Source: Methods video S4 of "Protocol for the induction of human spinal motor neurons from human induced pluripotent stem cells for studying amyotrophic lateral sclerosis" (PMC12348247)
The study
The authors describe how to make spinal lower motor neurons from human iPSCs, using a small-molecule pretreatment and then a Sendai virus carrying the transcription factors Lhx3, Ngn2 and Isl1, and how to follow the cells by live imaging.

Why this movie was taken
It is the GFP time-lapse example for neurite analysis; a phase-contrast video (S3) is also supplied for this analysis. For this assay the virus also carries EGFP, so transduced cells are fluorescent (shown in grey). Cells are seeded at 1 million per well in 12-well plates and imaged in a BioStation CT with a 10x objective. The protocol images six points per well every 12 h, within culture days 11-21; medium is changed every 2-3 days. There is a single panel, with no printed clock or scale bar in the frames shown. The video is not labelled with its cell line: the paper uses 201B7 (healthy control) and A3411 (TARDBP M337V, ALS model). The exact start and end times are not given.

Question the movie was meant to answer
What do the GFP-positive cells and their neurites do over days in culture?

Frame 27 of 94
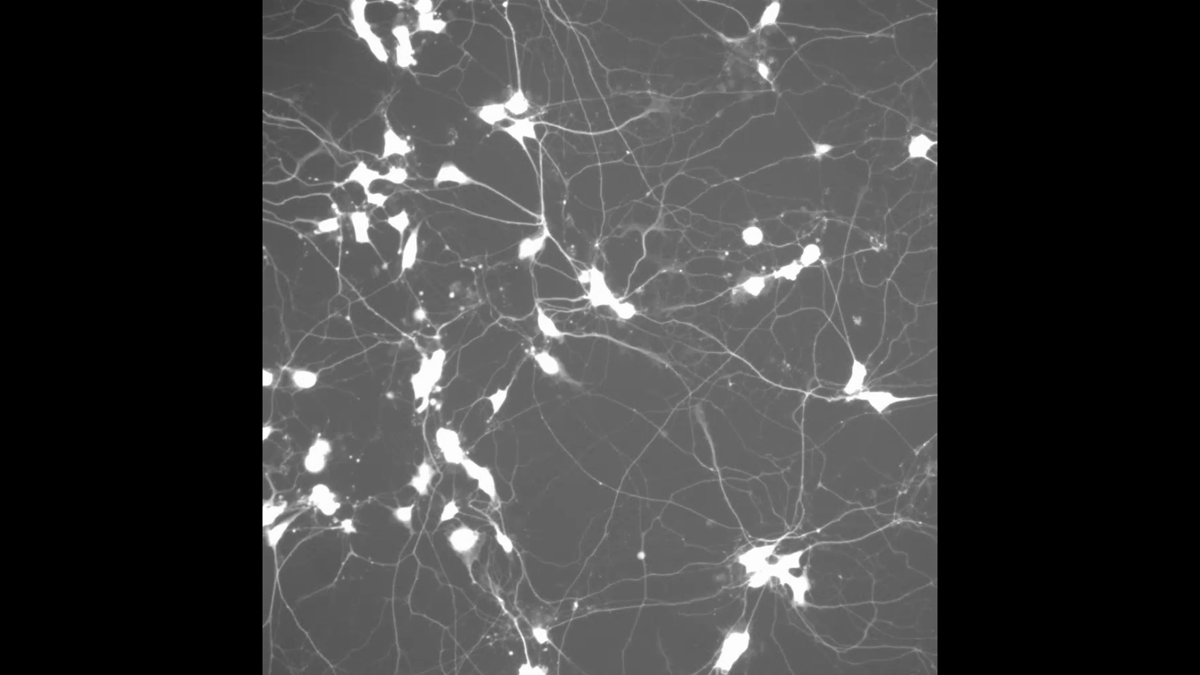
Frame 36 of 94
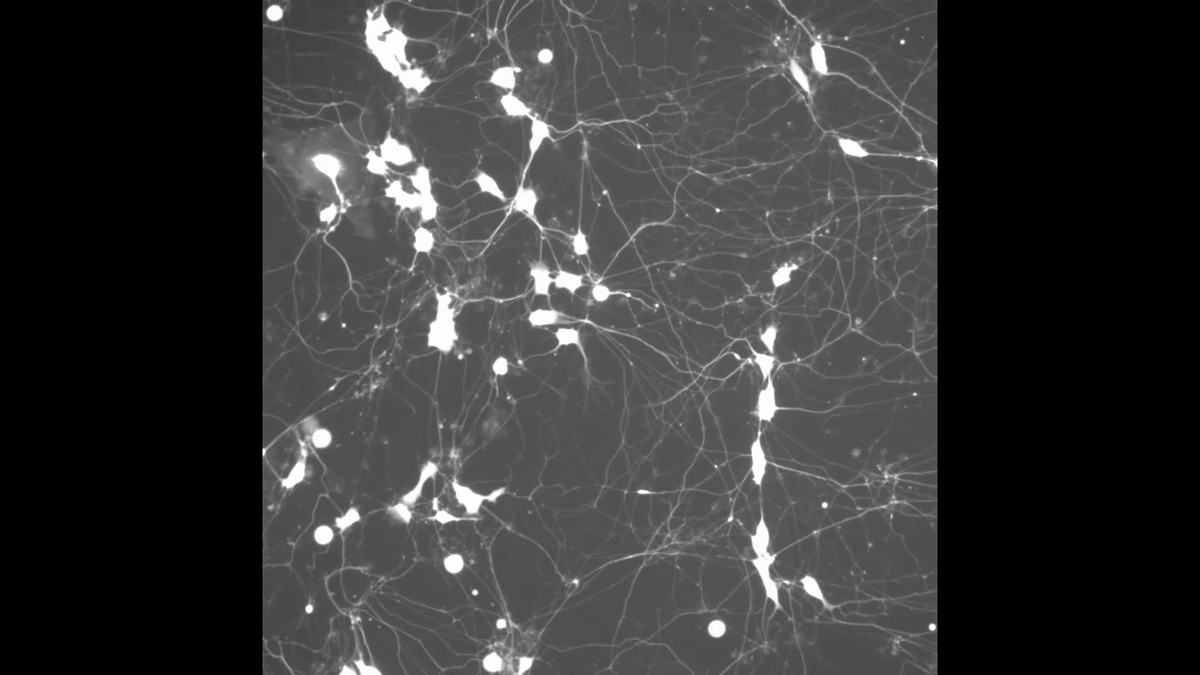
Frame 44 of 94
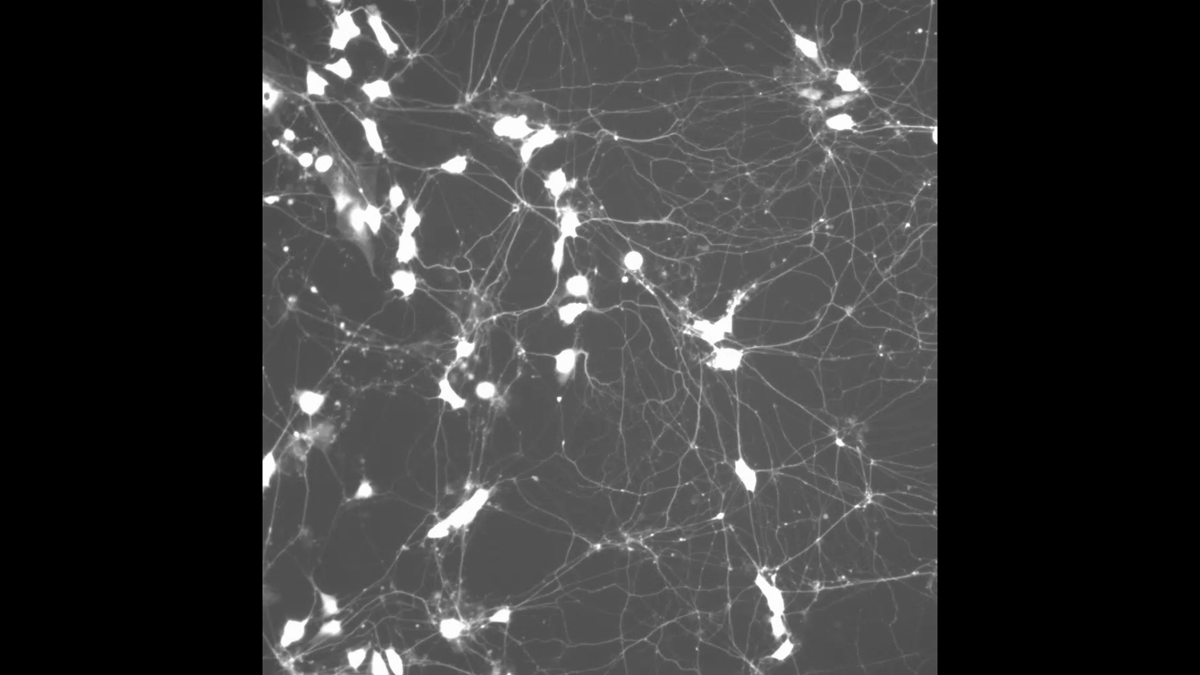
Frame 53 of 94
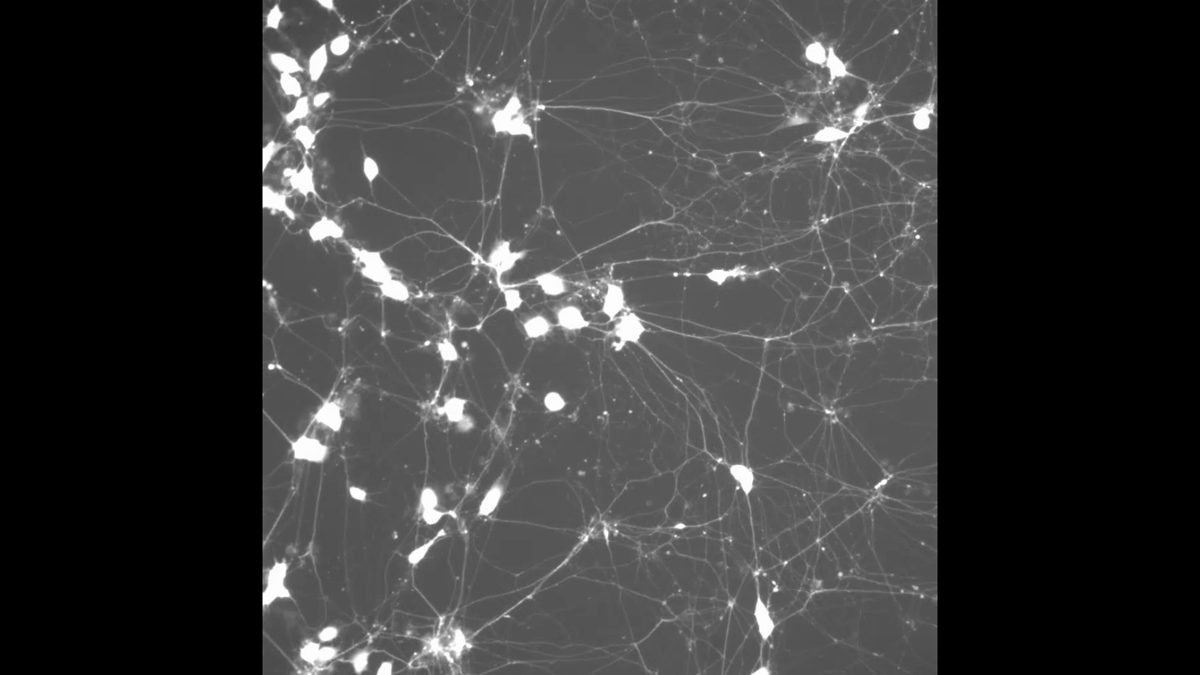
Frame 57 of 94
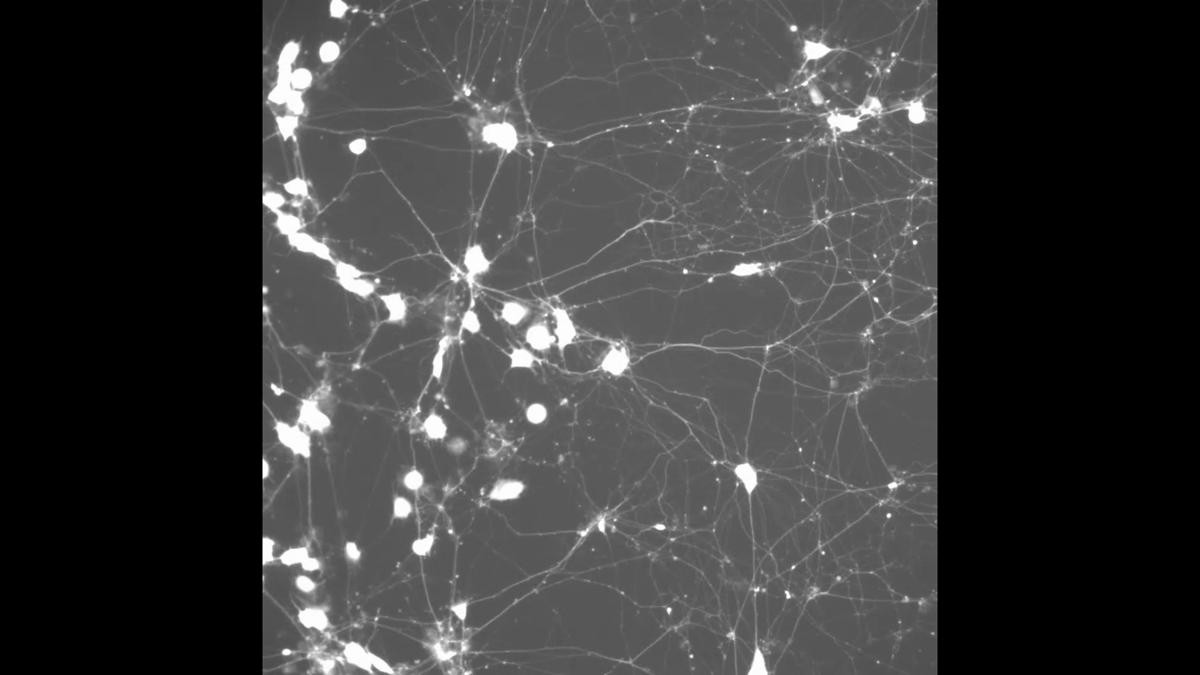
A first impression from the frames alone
A neurite junction keeps its convergence for days while labelled somata come and go, around a clump of EGFP-dark cells. Labelled somata reach the junction, leave by frame 44, return by frame 53 and leave again by frame 67, yet neurites keep converging as the junction shifts and simplifies to a node. The earlier phase-contrast comparison puts an EGFP-dark clump there throughout. A small, mobile cell group may therefore organise the routing of labelled axons. Whether it attracts neurites, simply adheres to them, or is gathered by their tension is not known.

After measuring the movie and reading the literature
Labelled neurites meet at moving, dim cell clumps
In one field of a human stem-cell-derived motor-neuron culture, 95 of 167 neurite meeting points away from brightly labelled cell bodies sit on clumps of cells, about twice the chance rate, and one followed for about a week lies on such a clump in all 16 pictures; what causes this was not tested.

What the movie cannot tell comes first. Whether the clump causes the convergence is untested: nothing was ablated, stained or measured for force, and the one timing test possible here gave no order. Correlation between nodes and clumps is equal 12 h either way.

The first reader saw a star of labelled neurites that persisted while labelled cell bodies came and went, with unlabelled cells at its centre. Most of this is in the pixels. The movie holds 22 distinct pictures, and S3 is the phase view of the same field, so frames 27-91 are 16 looks. In 16 of 16 the chosen point is at or above the field's 99.2nd percentile for convergence, and in 16 of 16 rounded phase cells are there. Labelled somata are near in 29-42, two cell widths off in 46-50, close again in 55-63 and remote from 68. In 5 of 16 pictures the clump also contains labelled cells. Clumps at nodes are typically dim rather than black, with a median of 19% of soma brightness.

Continuity is weakest between 50 and 55, when the node jumps 53 px and a small group is replaced by a larger one. Independent phase matching favours one moving node, at modest scores, but a handover is not excluded.

The local case belongs to a wider pattern in this single field. Of 167 nodes without a labelled soma nearby, 95 lie on a clump: 57%, against 23% for matched points and 30% for shifted maps. The excess survives every threshold tried. But 72 nodes have no clump, 95 of 161 isolated clumps are not strongly convergent, and the association is weak in frames 25-33. The tracked node and its clump move together when 49 px phase patches are followed (correlation 0.76-0.79 without the large jump), but not with smaller patches and a wide search.

I infer an ordinary process: in a clustering, unevenly labelled neuronal culture, adhesion and tension draw cells and fibres to shared vertices. Locust cultures do this over days, and mouse axons zipper into moving vertices. The rival that the clump is weakly labelled neurons, with their own neurites forming the star, is also live. The source paper measures neurite length and survival; none of its figures or text examined reports this.

The observation is partly confirmed, the association real in one field, and active organisation by the dim cells about 8% likely.

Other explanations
1. Dim or unlabelled cells actively attract or route axons, about 8%. For: association and co-movement. Against: node-clump correlation is 2.75 with clumps 12 h earlier and 2.90 with clumps 12 h later (4.8 at lag 0), so no lead; 95 of 161 isolated clumps are not strongly convergent. Needs ablation, not possible here.

2. The clump is weakly labelled motor neurons whose own neurites make the star, about 25%; can coexist with the best explanation. For: only 24% of node clumps are below 15% of soma brightness. Against: some cells are near background (77-98). Needs ISL1/HB9/TUBB3 staining.

3. Dead or dying rounded cells caught on neurites, about 15%. For: small, round, phase-bright; survival falls in Fig 4F. Against: cohesive over several pictures. Needs a viability dye.

4. Axon zippering alone, about 10% as a full account. For: 72 of 167 nodes without clump. Against: enrichment.

5. Artefact (drift, saturation, repeats, chance overlap), below 5% for the association; the linking of one junction across 50-55 remains uncertain.

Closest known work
Nearest: PMC3904852 (relevant passages opened). Locust neurons imaged daily to 18 days: neurites straighten under tension, parallel neurites fuse into bundles, unconnected branches retract, clusters are pulled by net tension against substrate adhesion. Same: moving cell clusters as network nodes over days. Differs: insect cells, no fluorescent label, clusters are the neurons themselves.

PMC5478281 (passages opened): mouse olfactory axon vertices zipper and merge under tension and adhesion. Same: shifting convergent vertices. Differs: minutes to hours, no cell clump needed.

PMC6783273 (passages opened): migration and outgrowth produce clustered, fasciculated rat cortical networks. Differs: PKC and activity are the subject.

PMC2717249: cited in PMC3904852, could not be opened; lead only.

Left as new: only that, in one human motor-neuron field, vertices of labelled neurites coincide with clumps of dim or unlabelled cells. No paper found stating this (searches 19-21, 23-25, 33-35).

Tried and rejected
Channel-by-channel drift estimates disagree because cells move; only five shifts on which channels agreed or nearly agreed were applied. The first soma-distance measure counted the node's own bright spot and was redone (a check replaced by 22). Lag analysis was symmetric. The automatic detector misses the tracked junction in 33, 38, 42, 55 and 59, so linkage there rests on the eye. In the first co-movement run the 50-55 match touched the search edge, so it was rerun with a wider window; the larger patch held, the smaller patch with wide search failed. S1/S2 unusable as replicates.

